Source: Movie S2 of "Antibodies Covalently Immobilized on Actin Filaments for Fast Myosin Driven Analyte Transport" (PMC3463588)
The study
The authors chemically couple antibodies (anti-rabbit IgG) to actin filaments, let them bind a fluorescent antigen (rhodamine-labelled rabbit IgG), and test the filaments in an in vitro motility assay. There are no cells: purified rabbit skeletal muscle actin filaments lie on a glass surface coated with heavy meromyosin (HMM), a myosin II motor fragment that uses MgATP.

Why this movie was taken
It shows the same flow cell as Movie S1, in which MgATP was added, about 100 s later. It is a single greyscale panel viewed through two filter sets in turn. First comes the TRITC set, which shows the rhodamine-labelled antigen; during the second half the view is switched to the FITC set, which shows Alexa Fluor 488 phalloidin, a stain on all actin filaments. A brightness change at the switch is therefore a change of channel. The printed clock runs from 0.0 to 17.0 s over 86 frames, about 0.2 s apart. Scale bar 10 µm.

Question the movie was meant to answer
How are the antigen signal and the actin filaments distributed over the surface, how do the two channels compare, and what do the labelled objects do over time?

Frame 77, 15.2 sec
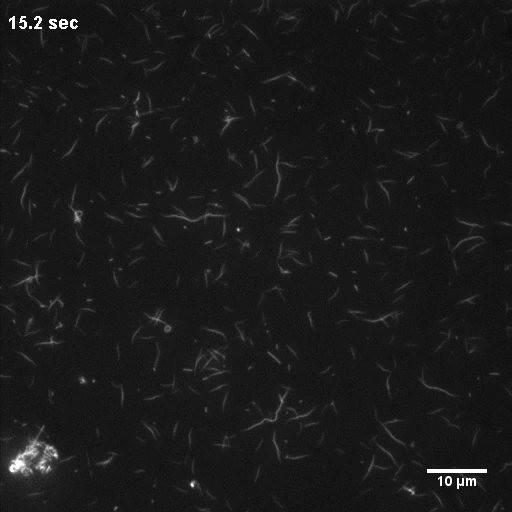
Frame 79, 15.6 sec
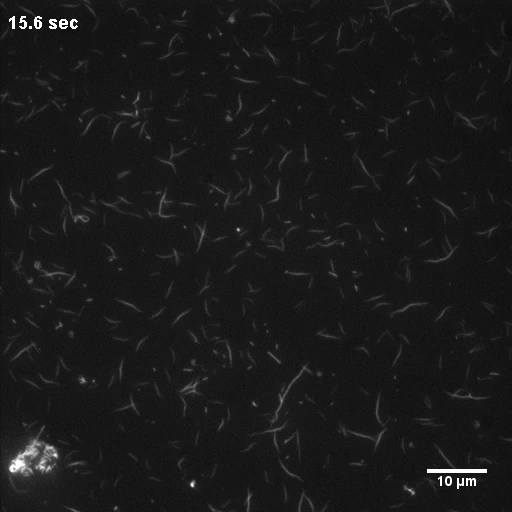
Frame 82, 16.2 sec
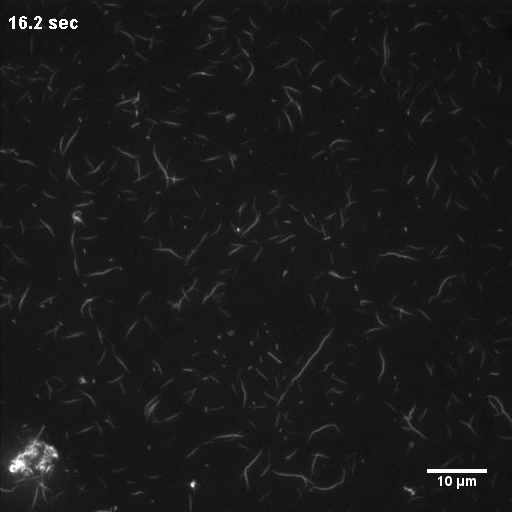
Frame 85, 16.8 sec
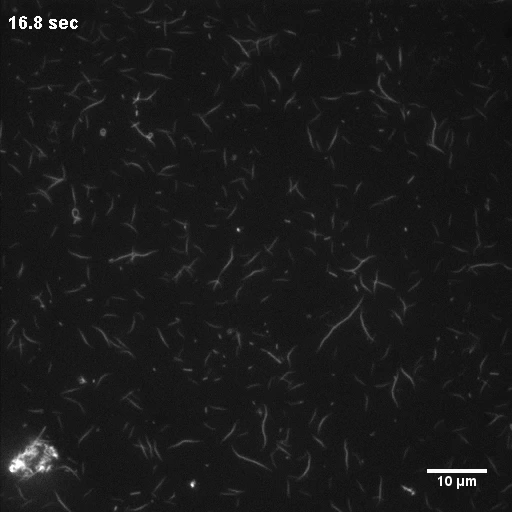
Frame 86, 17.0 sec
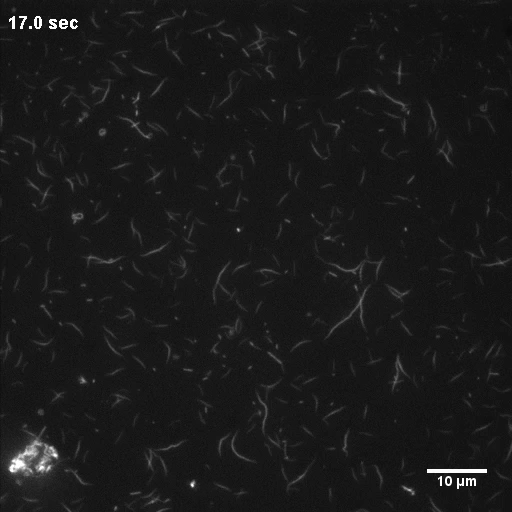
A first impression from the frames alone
A fan of several filaments appears to travel as one group at filament speed while opening and closing. Seen: at 15.0-15.2 s a dense tuft of short, roughly aligned filaments lies in the lower mid-field. A similar tuft appears in each later sampled frame, displaced roughly 2-3 µm per 0.2 s, about 20 µm in all by 17.0 s (near 10 µm/s by eye). It looks like a brush at 15.4 s, a compact crossing at 15.6-16.0 s, a narrow sheaf at 16.2 s, a hand-like fan at 16.4 s and a row of near-parallel filaments at 16.8 s. The notes followed filaments singly and treated contacts as brief, so they missed this group. Established: filaments must share polarity to slide together, and collective motion by weak collisions in motility assays needs far denser actin than this. Inference: this may be a loosely cross-linked polar bundle, perhaps joined by bivalent anti-IgG and its IgG antigen, with free ends that splay and close. Chance neighbours on similar paths remain possible, because identity between frames is not proven.

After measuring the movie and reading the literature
Gliding actin filaments briefly travel as a group
In one event in one movie, three or four separate actin filaments that had been running as two side-by-side pairs converged, turned a corner together and spread apart again within about two seconds, more like neighbours on similar paths than a glued bundle.

The first reader saw a fan of filaments moving as a group in the last two seconds. Part of this is real, as one event in one movie. From frame 78 to 86 a compact group of three or four filaments travels about 19 µm at about 12 µm/s, close to the single-filament speed of about 11 µm/s. It heads left, bends through nearly a right angle and continues downward. A search for the most persistent moving bright patch, given no location, picks this group as the outlier of the actin half (5384 against 3861).

Who is in the group? Exposure fills the frame interval, so each streak joins the next, and colour-coded successive frames show continuity. Two side-by-side pairs, running the same way from frame 72, merge at 78-80 and turn together. The tuft at 75-76 is mostly other filaments crossing, and a later joiner also only crosses. Identity is lost in the overlap at 80-82.

Is it a bundle held by antibody and antigen? Mostly not. The pairs arrive separately, and at frame 85 three parallel filaments run about 1 µm apart with signal close to background between them. Bridges of tens of nanometres cannot act over that distance (established knowledge). A brief link at 79-83, or one between the two members of the touching pair, is not excluded. Local flow is unlikely because a neighbour turns the other way. A favoured lane is unlikely but not excluded: earlier filaments cross it in other directions, yet traffic there was slightly above the field median at 7 of 8 points.

Could it be chance? Only as an uncommon event. Independent simulated filaments form three-member groups this tight for eight or more frames in about 5-20% of movies and for nine or more in 0-5%. Rendered simulations reached the observed score in 0 of 94 movies (maximum 5067). That counts against pure coincidence, but the null is approximate, distances were judged by eye, and the event was chosen after looking. Tracked neighbours elsewhere show no polar alignment, although touching filaments escape that test.

The source paper titles this movie as aggregation, but its legend points only to the corner mass; I found no description of a moving group. The closest opened paper describes short-lived aligned seeds at densities about a hundred times higher and no angular correlation at a density like this.

I conclude that near-parallel neighbours coincided, perhaps with slight steering at contact. Neither cause has been tested. More dilute movies, with and without antigen, scored the same way, would decide.

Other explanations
1. Loosely cross-linked polar bundle through antibody-antigen bridges (about 10%). For: the authors title this movie aggregation through antibody and antigen; C and D touch at 75-78; the shared turn follows contact. Against: A,B and C,D arrive separately, there are gaps at 78 and 84-86, and members splay and cross independently; fewer than 20% of filaments carried visible antigen. A short-lived link during 79-83, or one joining only C and D, is not excluded.
2. A fixed track or motor-rich lane (about 7%). For: one narrow lane at 79-82, and before the event (frames 58-74) the smoothed signal was above the field median (1.93) at 7 of 8 points on the path, above the 75th percentile at 2 and above the 90th at 1. Against: 6 of 8 points are below the 75th percentile, and the maximum projection shows earlier filaments crossing the lane in other directions.
3. Local flow or stage drift (about 2%). Against: immobile spots stay put, and the joiner beside the group turns the other way.
4. Different filaments making up the tuft each time (about 6% for 78-86). Largely true at 75-77; streak continuity argues against it later, except through the overlap at 80-82.

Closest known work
PMC5489493 (opened), actin on HMM at high density. Same: short-lived 'seeds' of aligned filaments in coordinated motion that dissolve within seconds, and weak alignment at acute-angle collisions. Different: their seeds hold a few tens of filaments above a critical density of 5 filaments per µm2; their dilute control (0.03 per µm2, close to the roughly 0.04 per µm2 here, estimated from the segment counts of) shows no angular correlation. What is left as new is one example of a three- to four-filament group at dilute density, which may be coincidence.
PMC3463588 (source, opened): antibody-antigen aggregation, claimed for the corner mass; also mentions fascin bundles transported by HMM.
Search results only, not opened: PMC7749307 and PMC11129142 (polar and nematic swarms), PMC8866476 (microtubule path persistence).

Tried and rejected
Looser group criterion (2.5 µm radius) with independent walkers: about 3 to 25 triplets lasting at least 8 frames per simulated movie depending on density, so it does not discriminate. Field-wide heading correlation: no polar order; a small nematic value of 0.13 at 2-3.3 µm (n=173 non-independent pairs) against about 0.01 in time-shifted controls is mildly against independent headings. The under-2 µm bin (n=36 pairs, mean polar cosine -0.44) points away from polar alignment but is biased, because touching filaments merge in segmentation. Search in S1 and the TRITC half: signal too low. Tuft brightness as a member count: overlaps and neighbours make it unusable. Tracing back before frame 72: paths pass through another crossing, so a common origin is not resolved.

